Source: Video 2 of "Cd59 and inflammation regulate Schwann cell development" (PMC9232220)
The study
The authors made zebrafish mutant for cd59, which encodes a small GPI-anchored protein best known as a complement inhibitor, and test what it does in developing Schwann cells, the myelinating glia of peripheral nerves.

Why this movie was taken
It shows living Schwann cells along the posterior lateral line nerve in a cd59 uva48 mutant (15 bp deletion at a splice site, used as a loss-of-function model); Video 1 is the wildtype counterpart. The transgene sox10:tagrfp fills sox10-expressing cells with cytoplasmic TagRFP, shown as dark signal on a light background. The embryo is anaesthetised, in agarose, with pigment suppressed by PTU. Spinning disc confocal z-stacks, x40 objective, somites 11-13 (about 320 µm), one panel. One image every 10 min from 48 to 55 hours post fertilization, played at 3 frames per second; no printed clock. Magenta arrowheads were added by the authors to mark events they scored. Branched cells off the nerve are not labelled. Scale bar 25 µm.

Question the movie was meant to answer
How do Schwann cells along this nerve behave over these 7 h without normal cd59, and does this differ from wildtype?

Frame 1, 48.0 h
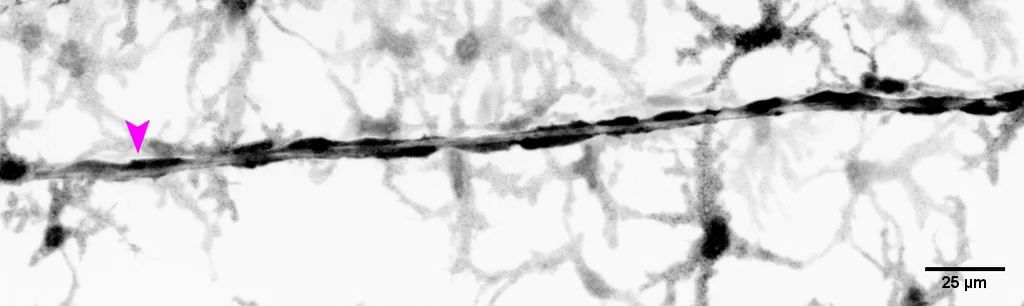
Schwann cells already line the posterior lateral line nerve as a nearly continuous chain. Their sox10:tagrfp-filled bodies are drawn out along the nerve and joined by thin processes, and they flank a paler core where the unlabelled sensory axons should run. From other work, these neural crest-derived glia migrate in with the growing axons, divide under axonal signals such as neuregulin-ErbB, sort axons and then begin to myelinate at about this age. Cell number therefore has to be matched to the axons as precursors leave the cell cycle and differentiate.

Cd59 is best known for blocking assembly of the complement membrane attack complex, so its loss could expose Schwann cells to sublytic complement attack, which in other cells can drive either proliferation or injury. The mutant tests whether division, survival or movement changes, though only comparison with the wildtype movie can show a difference.

At 48 h the nerve looks populated and intact, with no obvious gaps or fragmenting cells. The marked Schwann cell is still slender and pressed against the axons; the authors probably flagged it for an upcoming division, but nothing yet shows mitosis. The branched cells off the nerve also express sox10 and are probably crest-derived pigment cells.

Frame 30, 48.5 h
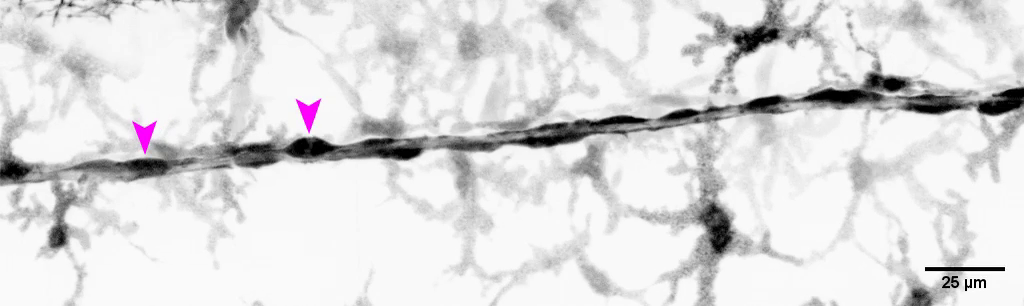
A Schwann cell on the nerve has entered mitosis. The second marked cell was a lens about 12 µm long, flattened on the axons, at 48.0-48.3 h. By 48.5 h it had not shortened but had swelled from about 4 to 6 µm thick, with a pale stripe across its middle. The stripe is probably the metaphase plate, because condensed chromosomes exclude cytoplasmic TagRFP and the outline is not yet pinched; an early cleavage plane is the alternative. Either way it lies across the nerve, so the daughters should separate along the axons.

Rounding up off the axons within about 10 min fits cortical actomyosin tension and loosened adhesion making room for a spindle. The cell nevertheless stays in the chain, keeping its place on the nerve.

The first marked cell has thickened into a lens shape but has not rounded fully, which is compatible with approaching mitosis without proving it. Neighbouring Schwann cells remain slender and intact, so there is no sign of injury here.

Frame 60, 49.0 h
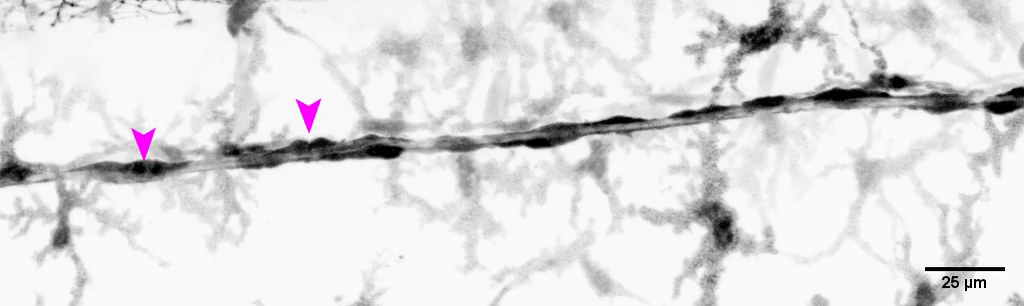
The second marked Schwann cell has completed division, and its sequence confirms that the stripe at 48.5 h was a metaphase plate. By 48.7 h that single TagRFP-excluding band had become two, about 7 µm apart along the nerve with cytoplasm between them, as expected of sister chromatids pulled apart in anaphase. By 48.8 h a cleft separated two daughters between those positions, so anaphase and furrowing took roughly 20 min. At 49.0 h both daughters are already lower and pressed against the axons, probably as cortical tension relaxes and adhesion returns. Dividing along the nerve leaves both in contact with the axons, which likely supply their survival and differentiation signals.

The first marked cell shortened from about 17 to 13 µm by 48.8 h and now shows pale patches, but it has neither rounded off the nerve nor formed a single plate. The patches are probably chromosomes condensing and beginning to gather, which would make this early mitosis rather than anaphase. Two neighbouring divisions under way within an hour show that proliferation is continuing here, but not that it is excessive without the wildtype comparison.

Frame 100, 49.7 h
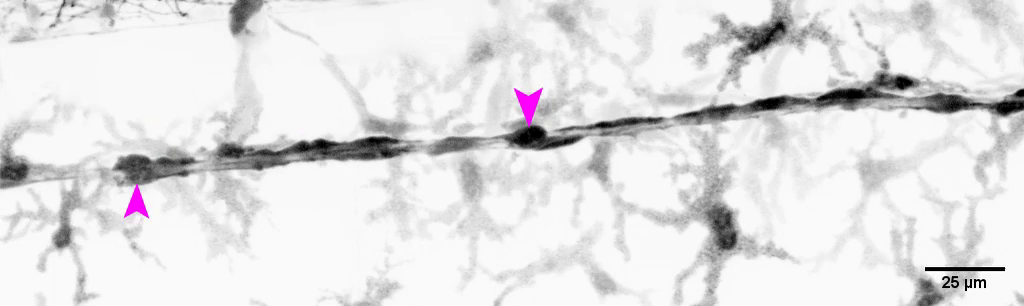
The first marked Schwann cell has now divided, and two more have rounded up, so proliferation along this stretch of nerve is continuing. At 49.2 h the dividing cell was compact with a single pale band across it, its metaphase plate, and by 49.4 h two daughters lay end to end along the axons. The pale band inside each daughter is probably its share of the chromosomes.

The newly marked cell farther along the nerve stayed spindle-shaped through 49.6 h, then within 10 min drew in to a dense, compact body beside a still slender neighbour. This resembles the earlier mitotic entry, though no metaphase plate is visible yet.

Where the first cell divided, a rounded, mottled body is now marked. Because a daughter re-entering mitosis within 20 min is implausible, it is probably the paler Schwann cell that overlapped the dividing pair. Rounding could also precede death, but there are no fragments; a visible plate or cleavage would settle it.

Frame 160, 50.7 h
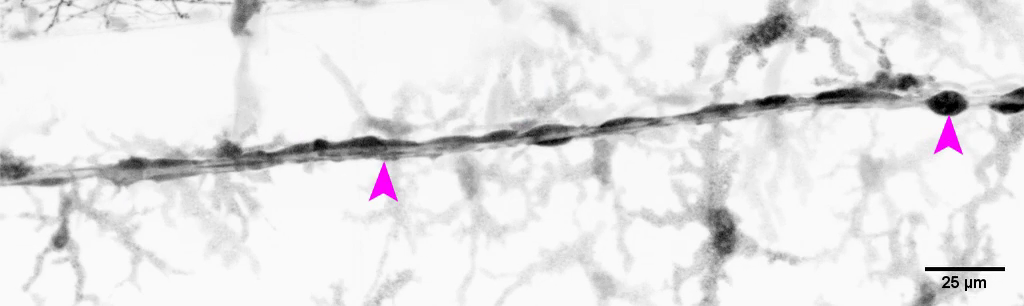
Schwann cells continue to divide one after another along the nerve. The middle cell that had rounded at 49.7 h did enter mitosis. By 49.9 h it had lengthened, with pale bands on either side of dense central cytoplasm, as expected of separating chromosomes in anaphase. At 50.0 h two daughters met at a narrow cleft, probably around a midbody, and they then flattened along the axons over the next 40 min.

The mottled cell was in mitosis too, not dying. At 49.9 h two dense halves flanked a pale stripe across it, probably the metaphase plate, and by 50.0 h a notch had opened between two pale lobes lying along the nerve. Both lobes were flat beneath the earlier daughters by 50.2 h.

A third cell, between those two, became compact by 50.2 h, had two pale bands about 7 µm apart at 50.4 h, probably anaphase, and was slender again by 50.6 h. This fits division, although overlap hides its cleft.

Farther along, another Schwann cell shortened at 50.4 h, stretched out again at 50.6 h, then rounded fully by 50.7 h, probably entering mitosis. The staggered timing suggests that each cell follows its own cycle under a shared permissive signal, perhaps axonal neuregulin: blocking ErbB at 48 h cuts Schwann cell DNA synthesis within 6 h on this nerve [PMC3957165]. Whether loss of Cd59 raises this rate still requires the wildtype count.

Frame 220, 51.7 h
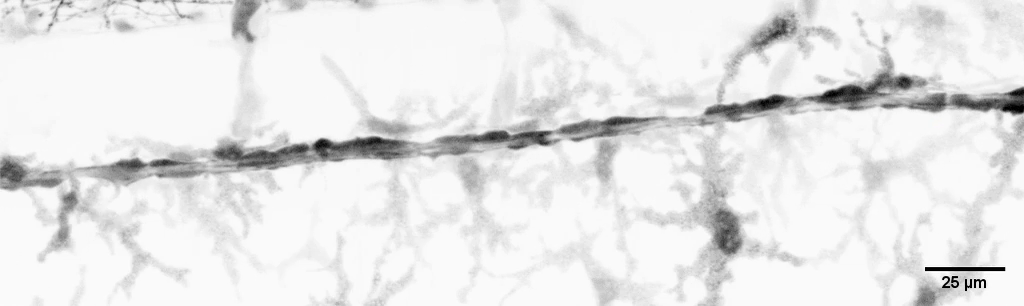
The Schwann cell that rounded farther along the nerve at 50.7 h was indeed in mitosis. By 50.9 h two pale, TagRFP-excluding bands flanked dense central cytoplasm, as expected of sister chromatids moving apart in anaphase. By 51.1 h a narrow cleft separated two daughters, again end to end along the axons. They flattened within about 10 min but stayed beside each other, with the thin gap still between them at 51.7 h. Their paler TagRFP probably reflects cytoplasm spread into a thinner layer as they reattach to the axons.

Other sisters part. The two daughters of the middle cell, which met at a cleft at 50.0 h, have moved in opposite directions along the nerve, and their facing ends are about 15 µm apart by 51.7 h, with another Schwann cell between them. Migration along the axons may thus spread some new cells over the nerve, while others stay where they were born.

After the division at 51.1 h, no other Schwann cell visibly rounds up through 51.7 h. This pause of about 40 min could simply be chance among asynchronous cycles, so it does not show that the cells have left the cell cycle. The chain remains continuous and no cell fragments, so loss of Cd59 is causing no overt Schwann cell death here.

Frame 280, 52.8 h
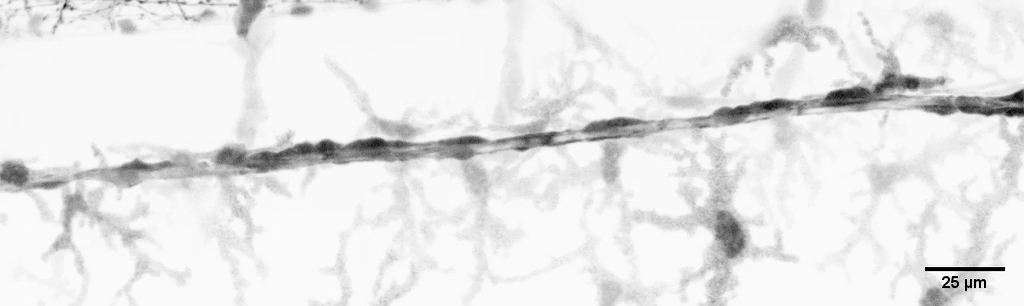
Schwann cells stop dividing for now but keep moving along the nerve. From 51.7 to 52.8 h none cleaves, shows a TagRFP-excluding plate or rounds up, extending the pause to about 100 min after the last division. After several divisions in the first three hours, many cells could be in interphase or leaving the cycle to differentiate, but a small sample of asynchronous cells could also produce this.

One daughter of the division at 50.0 h slides about 9 µm along the axons in this hour, allowing for tissue drift, and comes to lie over a paler neighbour. Its probable sister has moved the other way and now overlaps the next cell, so their facing ends are roughly 30 µm apart. Thin processes bridge the sparser stretches they leave. Near the arching branched cell, another Schwann cell draws in a tapered end and becomes blunt and thicker. These changes look like migration and repositioning on the axons, with no fragmenting cells.

The branched, probably pigment-lineage cell is also dynamic. Its arm reaching the nerve pulls back by 52.3 h to a blunt, beaded tip, while side branches lengthen. Its body pales faster than other cells do, probably as cytoplasm redistributes or the body leaves the imaged depth. This looks like remodelling of the arbor, not Schwann cell loss.

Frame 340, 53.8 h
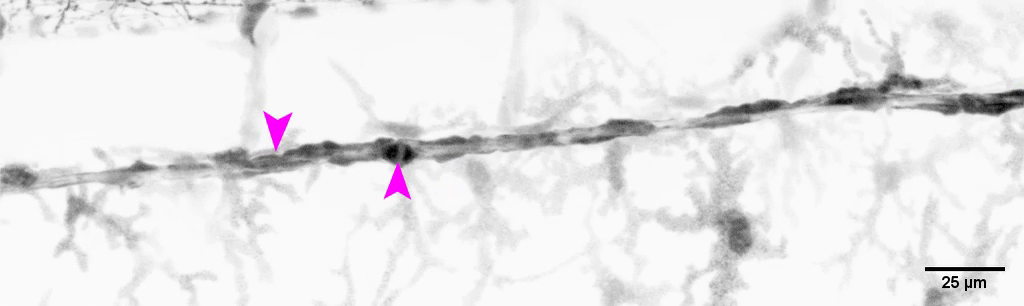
The lull was not a general exit from the cell cycle: several Schwann cells have gone through mitosis close together. A pale cell tucked beneath a denser neighbour swelled by 53.1 h and rounded by 53.3 h. Ten minutes later it had become two round daughters about 9 µm apart along the nerve, and by 53.6 h these had flattened back onto the axons. A second cell, nearer the first divisions, turned compact with a pale band across it at 53.5 h, probably its metaphase plate, and was low again by 53.6 h, which fits division, although its daughters overlap other cells.

Between them, a third cell was still elongated at 53.6 h, then rounded by 53.8 h with a pale stripe across the nerve axis, probably its metaphase plate. The cell flagged at the field edge was swollen at 52.9 h, showed a pale stripe across its visible part at 53.1 h and lay low by 53.3 h. That also fits mitosis, but it is too cut off to show daughters.

The Schwann cell that thickened near the arching branched cell has not rounded, so that was probably repositioning. Proliferation therefore persists almost six hours in, with no fragmentation; whether it is excessive still needs the wildtype comparison.

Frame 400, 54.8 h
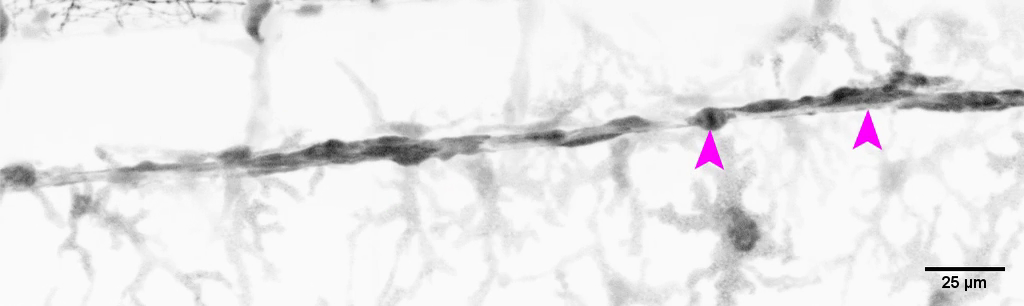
Schwann cells are still dividing as the recording nears its end. The middle cell completed the mitosis begun at 53.8 h: it stayed dense and round at 54.0 h, then was low against the axons by 54.1 h, although overlapping neighbours hide the cleft between its daughters. Beneath the branched cell that sits against the nerve, a pale Schwann cell emerged beside a denser neighbour by 54.0 h. At 54.3 h it was compact, with two dense halves around a pale band, probably its metaphase plate. At 54.5 h two pale bands lay about 7 µm apart with a furrow notching the cell between them, and by 54.7 h the cells there were slender again. The dense neighbour did not divide.

The clearest mitotic entry is a pale cell that lay alongside a denser neighbour. From 54.1 to 54.5 h it gathered its body about 6 µm away along the nerve, then rounded within 20 min while keeping thin tethers to the chain. At 54.8 h pale zones flank dense central cytoplasm, probably anaphase, though cleavage is not yet visible.

Repeated divisions without fragmentation show proliferation and survival in the mutant; excess still requires the wildtype count.

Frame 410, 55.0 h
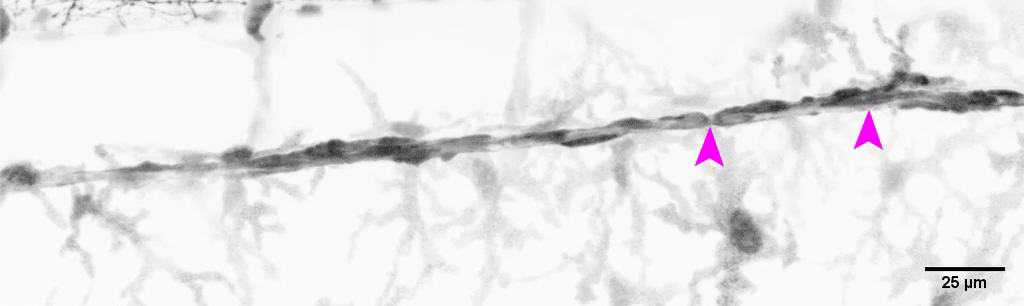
The pale Schwann cell has finished dividing, which supports the anaphase reading at 54.8 h. Within 10 min its round body, about 10 µm across, became two low daughters meeting end to end at a narrow cleft, each now stretched over roughly 12-14 µm of nerve. The daughter facing the sparser stretch covers axons that had only thin tethers beside them, while its sister partly overlaps a denser neighbour. So cytokinesis and respreading ran together quickly, probably as cortical tension fell and adhesion to the axons returned. The paler interior of each daughter may be a re-forming nucleus, or simply thinner cytoplasm.

At the other marked site, beneath the branched cell against the nerve, the division furrowing at 54.5 h has settled: the cells there lie low and overlap, and hardly change now.

Over these 7 h, cd59 mutant Schwann cells divided repeatedly, with clearly resolved daughters staying on the nerve and no visible fragmentation. This shows continuing proliferation without overt death; whether Cd59 normally restrains it depends on the wildtype count, and complement involvement is untested here.

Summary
Schwann cells line the posterior lateral line nerve in a chain. From other work, axonal neuregulin-ErbB signals promote their migration and division before they myelinate; blocking ErbB at 48 h reduces their DNA synthesis within 6 h [PMC3957165]. Here the cd59 mutant Schwann cells divided early and late in the recording. Cells rounded off the axons within about 10-20 min, probably through actomyosin tension, and the clearest formed a TagRFP-excluding chromosome plate across the nerve. They then split and flattened back onto the axons.

I count eight divisions with daughters or a furrow visible, near 48.8, 49.4, 50.0 (two cells), 51.1, 53.4, 54.5 and 55.0 h. Four more were probable from chromosome bands followed by flattening, near 50.4, 53.1 (cut off at the field edge), 53.5 and 53.8-54.1 h. No mitosis was visible between about 51.1 and 53.1 h, but cells kept moving: the sisters born at 50.0 h moved apart along the axons, while those born at 51.1 h stayed side by side. Resolved daughters stayed on the nerve, the chain remained continuous and no Schwann cell visibly fragmented. Nearby branched, probably pigment-lineage cells remodelled their arms.

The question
Schwann cells without normal cd59 still divide, complete cytokinesis, migrate and stay on the axons for these 7 h. The best evidence is the plate at 48.5 h with daughters at 48.8-49.0 h, the divisions completed at 50.0 and 51.1 h, and the final pair at 55.0 h. The authors flagged 12 sites here, matching the 8 clear and 4 probable divisions.

The wildtype counterpart (Video 1), over the same hours and nerve length, shows one flagged division, with a plate near 52.4 h and flat daughters 10 min later, and I found no unflagged one. So this pair of fish supports more division in the mutant, about 12 to 1. It is one animal each, and the mutant stretch began with about 1.3 times the labelled area, which is too small a difference to explain the gap but shows that counts need normalising. The authors' later recordings (54-75 h, Videos 3 and 4) carry roughly 20 flagged events in each genotype, so any excess may be limited to this early window, or vary between fish. Many embryos scored blind are needed. Neither movie tests complement, and this one does not show myelination or the fate of the daughters.

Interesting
1. Divisions fell into early and late groups, separated by about two hours. This could reflect partly synchronised cycles or a fluctuating mitogenic signal. Confidence is low: twelve events placed at random leave a gap this long about one time in ten. A FUCCI cell-cycle reporter in many mutant and wildtype nerves, compared with random timing, would test it.

2. Resolved divisions ran along the nerve, and daughters respread within about 10-40 min. Axon contact or cell elongation may orient the spindle and keep both daughters near survival signals. Confidence is high for the orientation, low for the cause. Labelled chromosomes and spindles, with local axon ablation or disrupted adhesion, would test it.

3. Division and movement may together even out glial coverage. The sisters born at 50.0 h ended roughly 30 µm apart by 52.8 h, and the last dividing cell drew away from a denser neighbour (54.1-54.5 h) before one daughter covered a sparser stretch (55.0 h). Confidence is low, from two examples, and the sisters' moves also left sparser stretches behind. Ablating single Schwann cells and mapping subsequent divisions and migration with a membrane label would test it.

